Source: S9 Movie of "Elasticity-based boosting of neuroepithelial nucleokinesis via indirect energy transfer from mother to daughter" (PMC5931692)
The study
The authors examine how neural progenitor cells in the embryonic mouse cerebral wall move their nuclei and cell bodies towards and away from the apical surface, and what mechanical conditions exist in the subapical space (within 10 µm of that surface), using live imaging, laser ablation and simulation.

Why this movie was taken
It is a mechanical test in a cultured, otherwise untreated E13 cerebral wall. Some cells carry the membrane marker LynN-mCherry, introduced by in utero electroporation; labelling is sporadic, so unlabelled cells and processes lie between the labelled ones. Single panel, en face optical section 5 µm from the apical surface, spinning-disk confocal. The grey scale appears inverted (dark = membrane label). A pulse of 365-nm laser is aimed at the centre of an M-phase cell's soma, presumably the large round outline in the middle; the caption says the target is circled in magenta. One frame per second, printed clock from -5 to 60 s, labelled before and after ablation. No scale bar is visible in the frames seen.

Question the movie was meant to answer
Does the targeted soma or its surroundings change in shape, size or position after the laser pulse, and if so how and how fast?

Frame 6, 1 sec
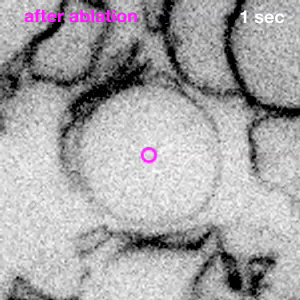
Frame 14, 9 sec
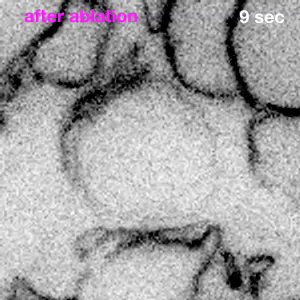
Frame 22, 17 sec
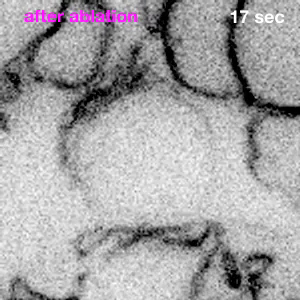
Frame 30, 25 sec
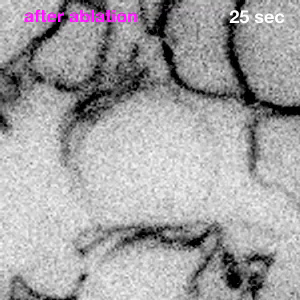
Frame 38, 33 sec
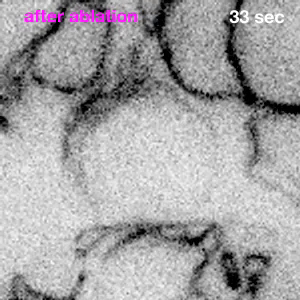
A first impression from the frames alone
The profile bends between nearly fixed ends and turns from a cup into an arch. Seen in frames: the middle of the profile advances steadily and reverses curvature, while its pointed end beside the small branched processes and its looped opposite end hardly advance. Inference: this is bending between lateral anchors, not translation of a whole cell. It suggests that the cell beneath had been dented by the mitotic soma and domes into the freed space, with the profile as a passive sheet on top. The pinned ends may be attachments or crowded vertices. A mid-line span measurement would then overstate the average inward displacement.

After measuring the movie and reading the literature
Membrane near zapped dividing cell bends inward
After a laser pulse weakens a rounded dividing cell in embryonic mouse brain, one neighbouring membrane profile does not slide inward as a block but bends, changing from a shallow cup into an arch while its two ends move much less.

What could not be tested comes first. No z-stack, whole-membrane label or inhibitor exists for this field, so the cause of the bending, what holds the ends, and a contribution from depth remain open.

In S9 a rounded dividing cell lies above a flattened, labelled profile, itself resting on a weakly outlined cell. After the laser pulse this profile bends. Its middle advances about 20 px (roughly 1.4 um), while the looped left end stays near background drift and the right spike moves 4-7 px. Fitted curvature changes sign, from -3.6 +/- 0.8 to +8.5 +/- 0.8, crossing zero about 3 s after the pulse and growing until 60 s. Fading at the pulse does not explain it: the cup is still measurable at 1-2 s, three thresholds agree on the sign, and sharpness is stable afterwards. The observation stands for 1 of 1 profile, with one correction: the right end lags rather than being fixed.

The likeliest cause is that the cell beneath, pressed by the dividing soma, relaxes into the space and carries the profile with it. Support comes from S8, where every membrane is stained. There a lower-left neighbour changes from a nearly straight to a convex face; its apex moves 19 px, its bordering corners 7 and 2.5. The authors' overlay in Fig 3F shows its far side almost unmoved. This is one face, not a rule: of four soma-facing sides tested in S8, only this one bulged, and three stayed hollow, with several tracks of low quality. The pre-pulse dent in S8 is also weak. In S9 itself the far side of the cell below is outside the frame, and the ablated cell extrudes apically in other examples, so an effect of depth is possible. Active bulging is untested, though onset within 1-2 s favours passive release.

The source paper reports somal shrinkage and centripetal recoil, prints this movie in Fig 3G, and draws the S8 bulge in Fig 3F without comment. I found no passage on neighbour curvature or lagging ends, having read by keyword. Fig 3H measures somal area, so the feared bias of a mid-line span does not affect it. S2D shows another ablated cell turning angular, but its neighbours are unlabelled. Two related papers from the same laboratory contained no such bending in the passages opened.

What is left as new is a measured shape change in one profile, matched by one already drawn neighbour. It is an ordinary way for a pressed neighbour to relax, real but modest, and the counts do not support extending it to the subapical space as a whole.

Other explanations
1. Tilted sheet or a different optical level. For: single plane; S26 and S2B-C show the ablated cell extruding apically, and S2C shows section shape changing with depth. Against: loop, spike and knot keep their appearance, sharpness is stable after the pulse, and one S8 face bulges with all membranes visible. About 0.17 as main cause.
2. Active actomyosin bulging, or laser-induced swelling of the neighbour. For: advance continues for 60 s; no inhibitor test of somal ablation exists here. Against: onset within 1-2 s with the rest of the surroundings. About 0.13.
3. Whole-cell translation or even radial recoil. For: general centripetal motion. Against: ends move far less than predicted; Fig 3F neighbour's far side stays put. About 0.07.
4. Brightness or saturation artefact of edge finding. Against: cup persists after fading, three thresholds and tracking agree. About 0.03.
5. Attachment versus crowding at the ends: a sub-question that cannot be decided here.

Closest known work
PMC5931692 (opened; the source) is nearest: same experiment and centripetal recoil, and its Fig 3F already draws one neighbour bulging in place. Left as new: the measured curvature reversal and end-versus-middle displacement of one profile in S9.
PMC5122735 (opened, passages): same laboratory, laser cuts of apical junctions whose vertices separate; lateral compression of processes near the surface is only discussed. No somal ablation or bending of neighbours in those passages.
PMC4309187 (opened, passages): review of stress-release tests; excessive subapical compression in the crowded TAG-1 knock-down. No bending of neighbour faces in those passages.
PMC11165716 (not opened, abstract only): compression elongating metaphase cells in fly epithelium.
Searches cover open titles and abstracts only.

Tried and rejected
The claim that broad neighbour faces in general dome inward was tested on four S8 faces and dropped: 1 of 4. A dark-path trace across the S8 face was partly caught by the junction knot, before the pulse and at frame 13; vertex and apex tracking plus images were used instead. A single-template fit of the S9 middle hit its -12 px limit and was replaced by chained tracking. Upper-edge values near x=185-205 jump between membrane layers, so the size of curvature is uncertain. Ring tracking in S9 failed on the faint right side. S19 and S26 were opened but do not test this.

